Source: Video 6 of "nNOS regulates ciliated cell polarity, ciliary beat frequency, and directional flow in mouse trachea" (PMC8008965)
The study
The authors ask what neuronal nitric oxide synthase (nNOS), an enzyme that makes nitric oxide (NO), does in the multiciliated cells lining the mouse trachea. They image live, flattened trachea explants from wild-type and nNOS-null (nNOS KO) mice, with or without drugs, following cilia and fluid flow together.

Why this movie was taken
NO commonly signals by activating soluble guanylate cyclase, which makes cGMP. Here nNOS KO explants are filmed without treatment (left) and with 8-Br-cGMP, a cell-permeant cGMP analogue (right; the paper gives 30 min of treatment for this experiment). Green is fluorescent wheat germ agglutinin, which labels the cilia; the red to orange dots are taken to be the 0.2 µm fluorescent beads added to track fluid flow. The view is onto the ciliated surface. The two panels are not stated to show the same area. The printed clock runs from 00:00 to 06:36 sec, read here as about 6.4 s. Scale bars 10 µm.

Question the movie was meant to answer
Does the cGMP analogue alter how cilia beat, or how beads move, in trachea lacking nNOS, and if so in what way?

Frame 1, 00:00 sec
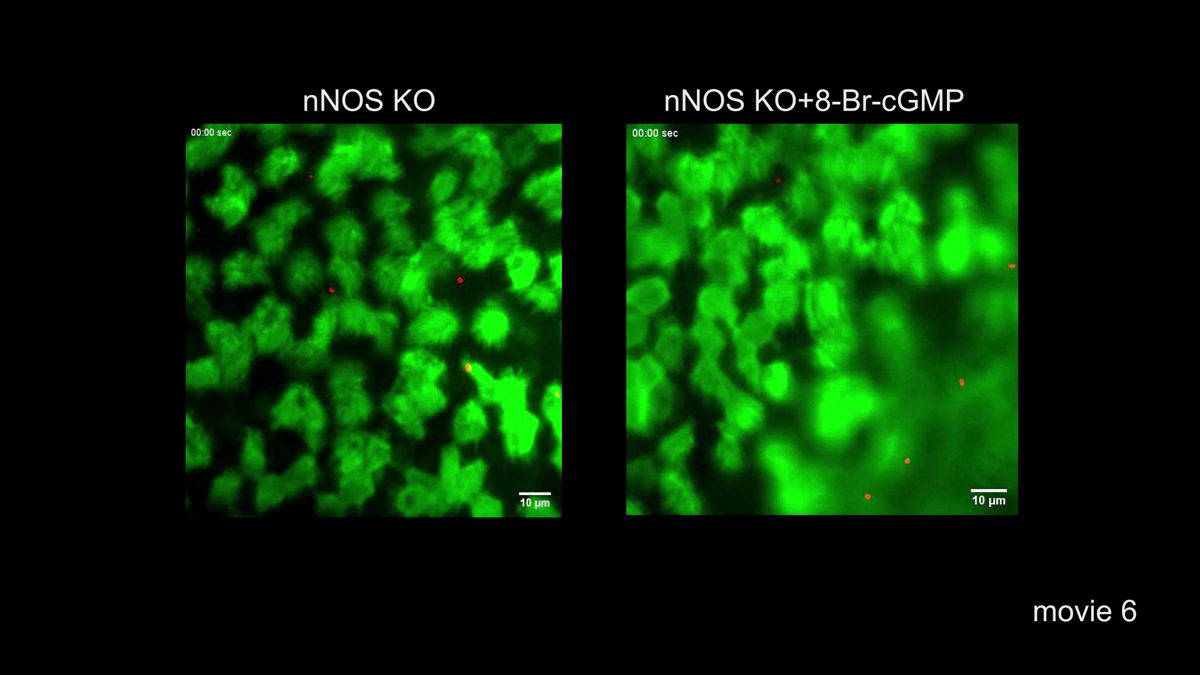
Multiciliated cells of the mouse trachea each carry a tuft of some hundreds of motile cilia, driven by axonemal dynein and normally beating many times a second in a shared direction, which sweeps fluid and trapped particles along the airway. Here wheat germ agglutinin binds sugars on the ciliary surface, so each labelled patch is one cell's tuft or several adjoining ones; the dark gaps between are probably the tops of non-ciliated, largely secretory cells.

These explants lack nNOS, so NO from that enzyme cannot stimulate soluble guanylate cyclase. 8-Br-cGMP enters cells and can act on cGMP targets such as protein kinase G without NO or the cyclase. If missing cGMP limits the cilia, the analogue should change beating, and bead transport should show whether that beating moves fluid.

At the start, the knockout cells clearly still build dense ciliary tufts: hair-like fringes radiate from many patches in the untreated tissue, and streaks run through several tufts in the treated one. The treated surface lies partly out of focus, probably because it is uneven, so fewer of its cilia can be judged. A few beads lie over each epithelium, but one frame cannot reveal beating, its coordination or flow.

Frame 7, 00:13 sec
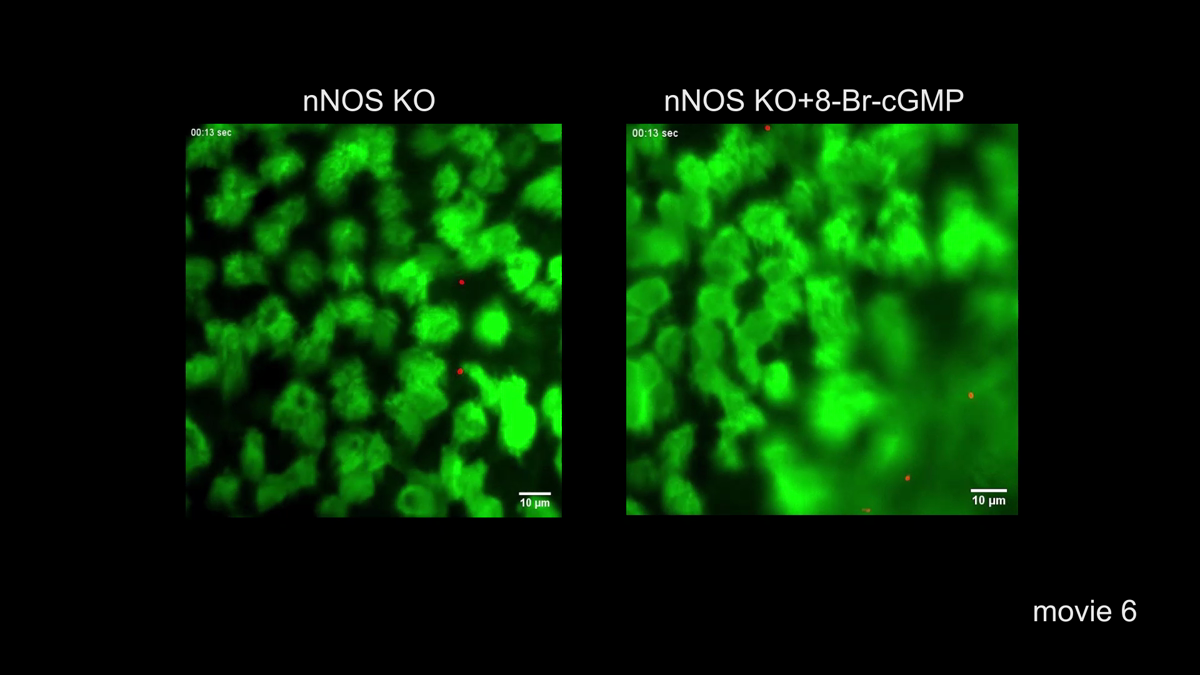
Cilia in both knockout tissues are actively beating, so losing nNOS has not stopped the axonemal motors. Over about 0.22 s the tufts stay in place while their outlines and internal streaks shift, as cilia swing through the imaged plane. In the treated tissue, tufts look least alike after roughly 0.07 s and regain a similar form after about 0.13 s, which suggests a beat near 7–8 Hz. Untreated tufts lose their shape more gradually, and many do not return to it in this time, so their beat may be slower; the interval is too short to time it.

The beads differ clearly. Over the treated epithelium, three advance steadily, roughly in one direction, by about 4–5 µm (some 20 µm/s), consistent with fluid being propelled. In the untreated tissue, one bead barely moves and another jitters by up to a few micrometres with little steady progress, perhaps rocked by nearby cilia. This fits cGMP strengthening propulsion, but bead height, sticking or regional flow could also explain it; the treated beads lie over blurred tissue.

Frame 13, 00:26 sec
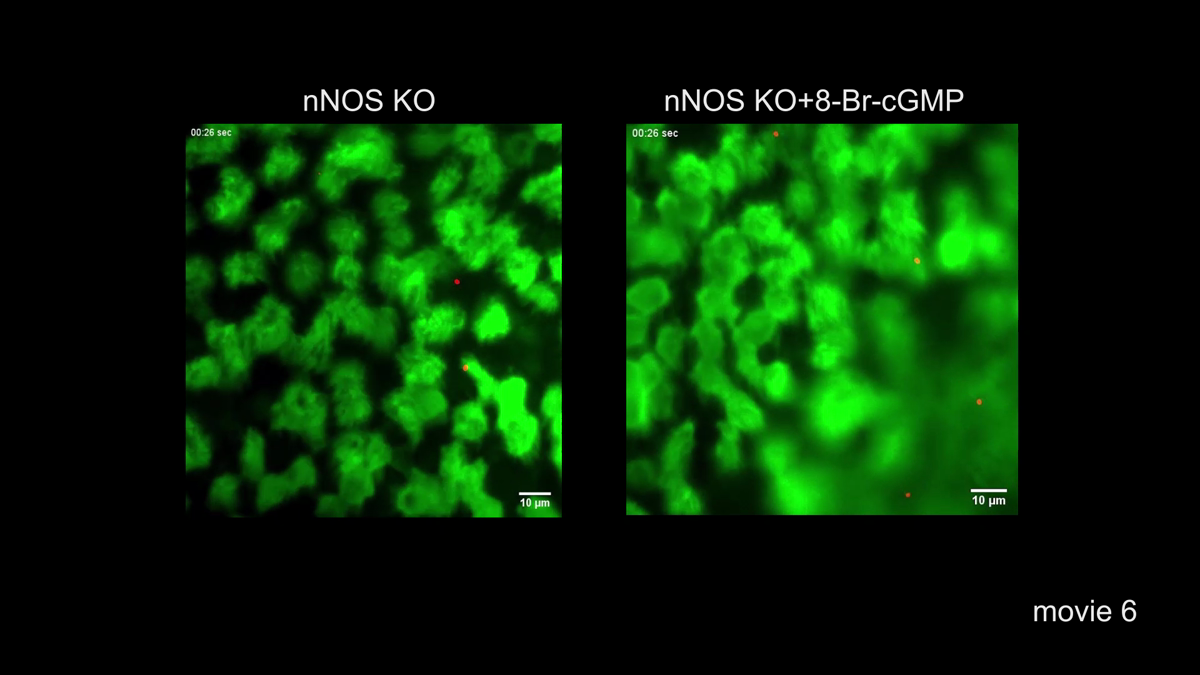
The cGMP-treated knockout cilia keep a regular rhythm, and it is faster than that of most untreated cilia. Several sharply seen treated tufts regain similar shapes about every 0.13 s, and across the treated surface beating mostly falls between 5 and 10 Hz, so neighbouring cells need not share one rate. In untreated tissue the rates are spread lower: about half of the moving ciliary areas beat below 4 Hz, and some have not finished one cycle since the start, while a minority approach 7 Hz. Slower dynein-driven cycling without nNOS, relieved by cGMP, would explain this, although these are different fields.

Fluid over the treated epithelium continues to carry beads the same way. One has left the field, and two go on at about 14 and 22 µm/s. Another bead comes into view beside a tuft, probably entering the focal plane. In untreated tissue, one bead shifts only about 1–2 µm, while the other rocks back and forth beside a tuft, as if nearby strokes push it without net transport. So few beads cannot separate a cGMP effect from bead height, adhesion or local flow.

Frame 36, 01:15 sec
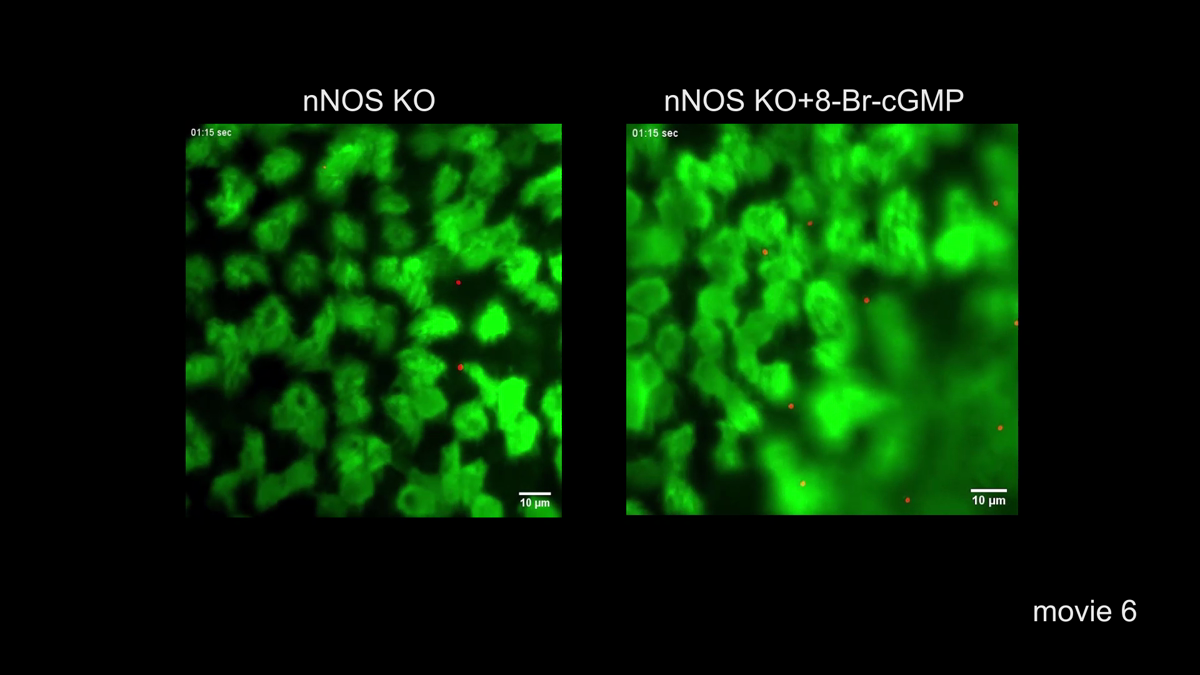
The cGMP-treated knockout epithelium is moving fluid over much of its surface, while the untreated knockout cilia beat but still carry almost nothing onward. Over about 0.8 s, visible beads over the treated tissue rise from three to about nine. Several new arrivals travel in broadly one direction, and one crosses a region beside sharply seen tufts for about 25 µm, so transport is not confined to the blurred area. Speeds range from about 8 to 38 µm/s, probably reflecting bead height above the cilia. One treated bead, however, rocks over a tuft without net progress, so stalling is not exclusive to untreated tissue.

In untreated tissue, one bead stays put and the one beside a tuft creeps only about 2 µm. Others appear briefly, shift a few micrometres and vanish, consistent with weak local pushing or with sticking. The cilia themselves differ: most treated areas beat at about 5–10 Hz (typically 7–8), whereas untreated areas range from below 2 to about 7 Hz (typically 3–4). Fewer strokes per second would move less fluid, so slow beating probably accounts for part of the weak transport.

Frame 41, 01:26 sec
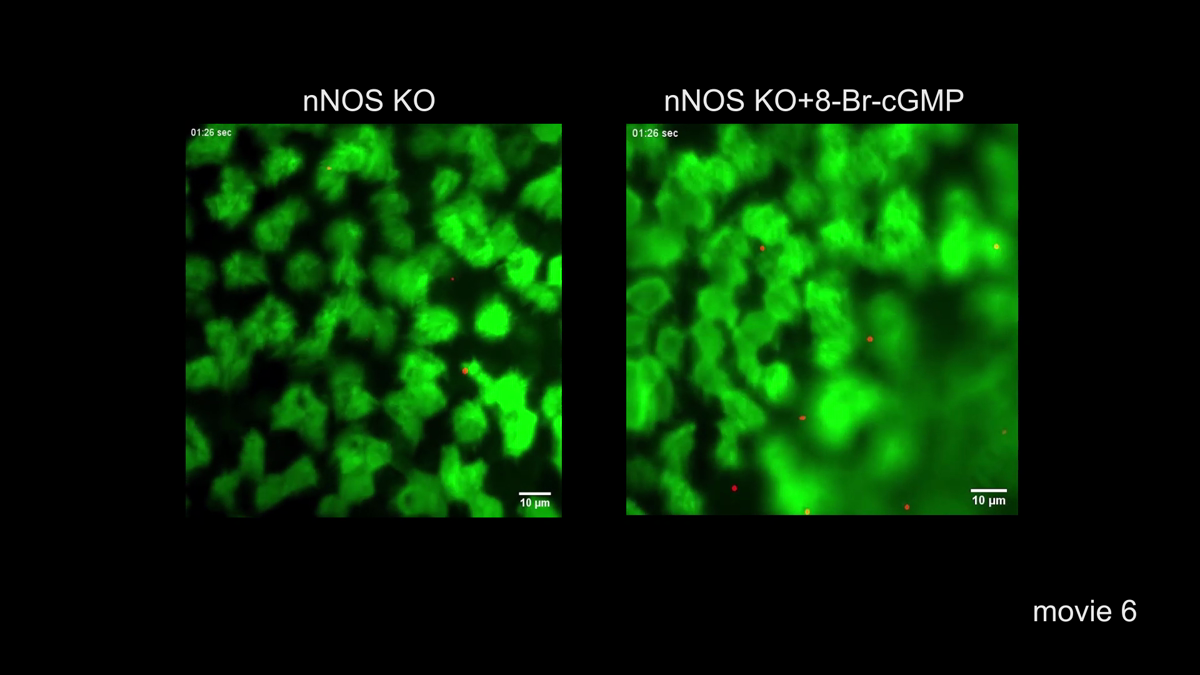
The treated knockout cilia drive fluid in pulses. Several sharply seen tufts regain their shape after about 0.14 s, near 7 Hz, and nearby beads advance unevenly. One bead beside a tuft goes about 11 µm in 0.18 s, fastest early, then slows and slips back slightly. That is what alternating effective and recovery strokes would do close to the cilia. Another bead advances about 12 µm, a new arrival near sharply seen tufts travels the same way, and two creep only about 2 µm. The bead over a tuft still rocks and returns in about one beat, so cilia move it without carrying it onward.

In untreated tissue, the bead beside a tuft swings 1–2 µm and nearly returns after the same 0.14 s. The tuft it touches therefore probably beats near 7 Hz, about as fast as treated cilia. It is not typical, because most untreated tufts around it take two or more times as long to complete a swing. Even a fast untreated tuft leaves its bead in place here, so tethering or stroke shape, as well as beat rate, may limit transport.

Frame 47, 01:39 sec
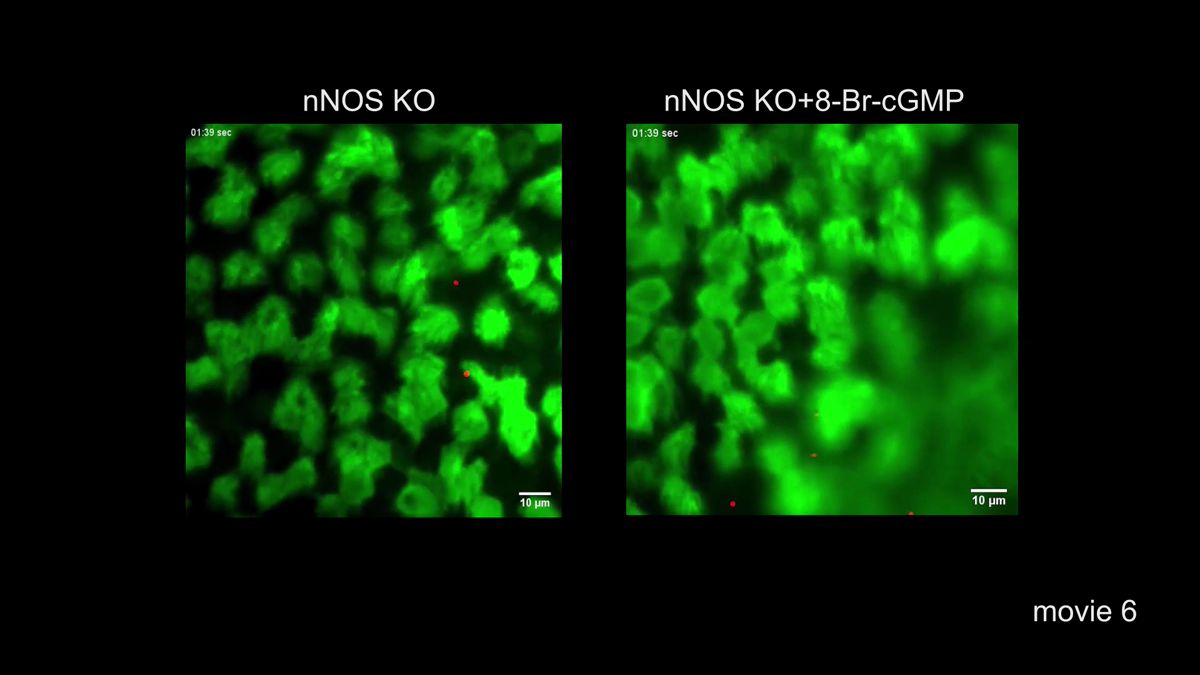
The cGMP-treated knockout cilia still beat mostly near 7–8 Hz, and the fluid again moves in surges. Two beads over 20 µm apart jump in the same 0.05 s step, one by about 3 µm and the other, if it is the same bead, by about 10 µm. Both then slow to about 1 µm per step, and the first surges again about a tenth of a second later. Shared timing suggests that neighbouring cells' effective strokes can push the fluid together. Overall the first bead travels about 11 µm (50 µm/s), while another moves about 4–5 µm in a similar direction. Visible beads fall from about eight to three as some leave the field or the focal plane, so fewer beads does not mean weaker flow.

In untreated tissue, cilia keep moving, typically at about half the treated rate, and the two persistent beads shift only 1–2 µm. One brightens, probably by moving nearer focus. The transport contrast holds, and slower beating is one likely reason for it.

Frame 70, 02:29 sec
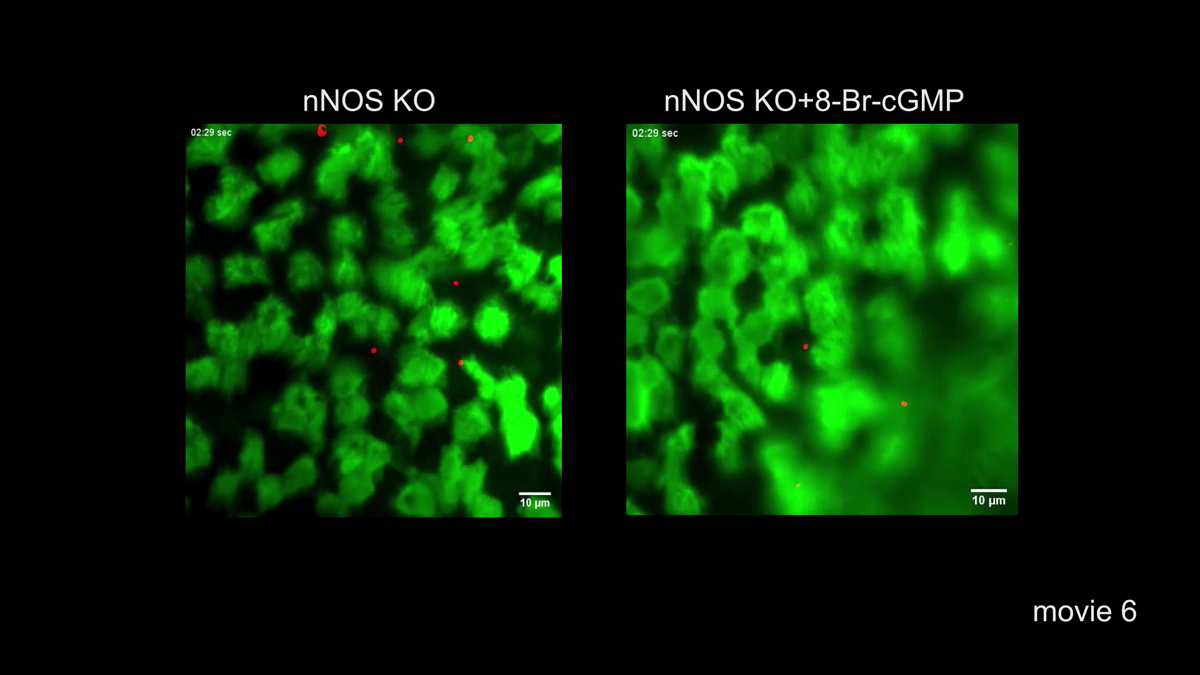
The cGMP-treated knockout cilia still drive directional flow, but untreated knockout cilia can now be seen moving a bead too. Over treated tissue, two beads advance about 17–19 µm in 0.7 s (roughly 25 µm/s). One gains about 2–5 µm per 0.12–0.15 s, about one beat at 7 Hz, before it is lost from view. Two later arrivals go the same general way at about 20–40 µm/s, while another, beside a sharp tuft, only creeps, probably in slower fluid or held by cilia.

In untreated tissue, visible beads rise from two to about six. One, if it is the same bead throughout, travels about 15 µm in irregular hops, averaging 23 µm/s. So my earlier "almost nothing onward" was too strong. Most others are held locally or drift: one stays put, one newly in focus rocks 2–3 µm between tufts, and one drifts about 6 µm. Untreated tufts still mostly beat at 2–6 Hz, against 6–9 Hz in treated tissue. cGMP may therefore make propulsion steadier and more widespread partly by speeding the beat, though uneven adhesion or bead height could also contribute.

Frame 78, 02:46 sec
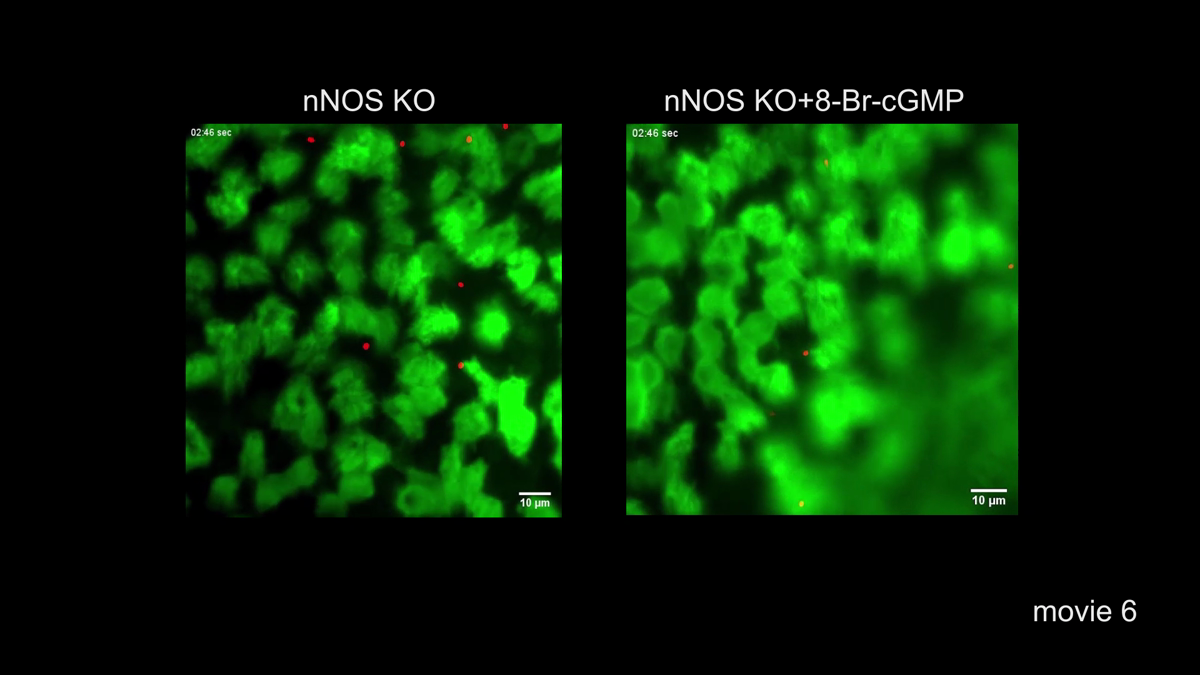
The cGMP-treated knockout cilia are pushing fluid over separate parts of the epithelium the same way, still in pulses. In about 0.28 s, four beads at different places move along a shared direction at roughly 20–40 µm/s, although one of these is lost early and one is faint. A bead that comes into view over ciliated cells gains about 2 µm, slips back, then jumps about 4 µm in one 0.04 s step, as expected if effective strokes outweigh recovery strokes. The bead beside the sharp tuft swings sideways by about 2 µm and repeats after roughly 0.14 s, while creeping 2 µm in the shared direction. It is therefore feeling each beat, in slow near-surface fluid or lightly held.

Untreated cilia keep moving, but most of their beads shift only 0–3 µm, and not in one direction; one may travel about 5 µm. Infrequent strokes could cause this, since many untreated tufts complete no more than one cycle in this time, and weaker or poorly aligned strokes or bead sticking could add to it. The contrast remains in net, shared transport, alongside a slower untreated beat.

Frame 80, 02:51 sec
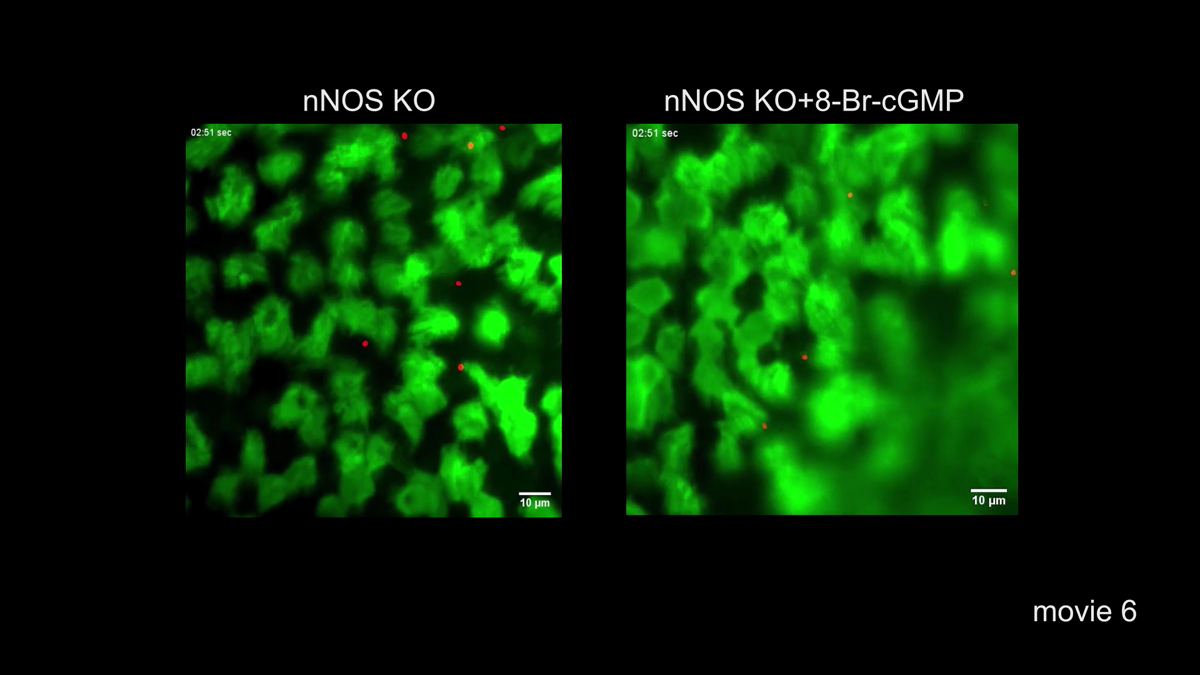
Several treated knockout cells appear to be caught mid-stroke. Cilia draw back from a gap among the sharply seen tufts, opening it step by step over 0.08 s, a little over half a beat at 7 Hz. Over the same interval, fluid above the tissue surges. One bead advances about 11 µm, roughly 130 µm/s if it is the same bead, since it nearly fades out midway. Another gains about 1 µm, then 3 µm in the next step. Both go the same general way but diverge sideways, so the flow is not perfectly parallel. The bead beside the sharp tuft swings about 2 µm toward it and back, gaining only about 1 µm, as expected in slow near-surface fluid or if lightly held.

Untreated cilia also change shape, yet their five persisting beads move only about 1–3 µm, with two going opposite ways; a sixth is lost. Weak or misaligned strokes could explain this, but so could tethering. The interval is too short to compare beat frequencies.

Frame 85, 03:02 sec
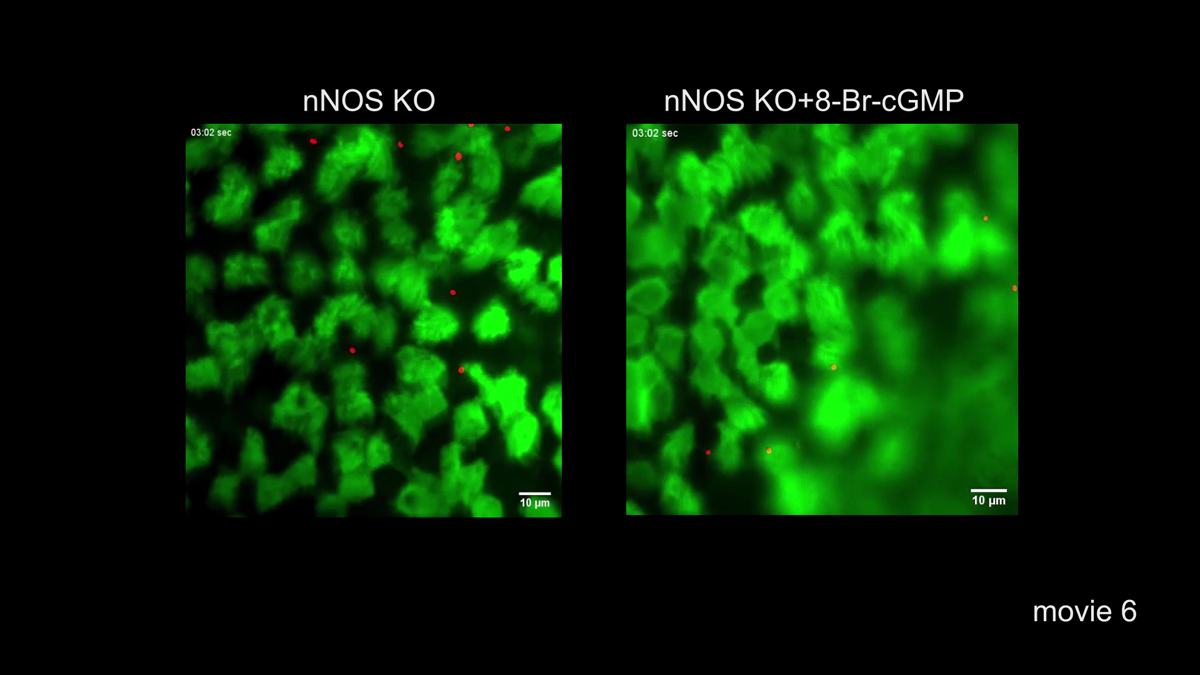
The treated cilia complete their stroke and carry on propelling fluid. The gap among the sharp tufts, open earlier, fills with cilia and reopens about 0.15 s later, which supports a mid-stroke reading and a beat near 7 Hz. The bead beside the sharp tuft, which had been creeping, swings once more, then jumps about 4 µm in one 0.04 s step and moves on past the tuft's edge, about 9 µm in 0.18 s overall. It was therefore only lightly held, or has probably been swept into faster fluid. It moves mainly across the shared direction, so single tufts seem to deflect local flow. Other treated beads follow the shared direction at about 20–55 µm/s.

The untreated cilia now show some coordinated transport: four beads between different tufts drift the same diagonal way, 3–5 µm each (about 17–27 µm/s), while another only rocks. That weakens my earlier suggestion of misaligned strokes; slower or intermittent propulsion now fits better, though bead height could still contribute.

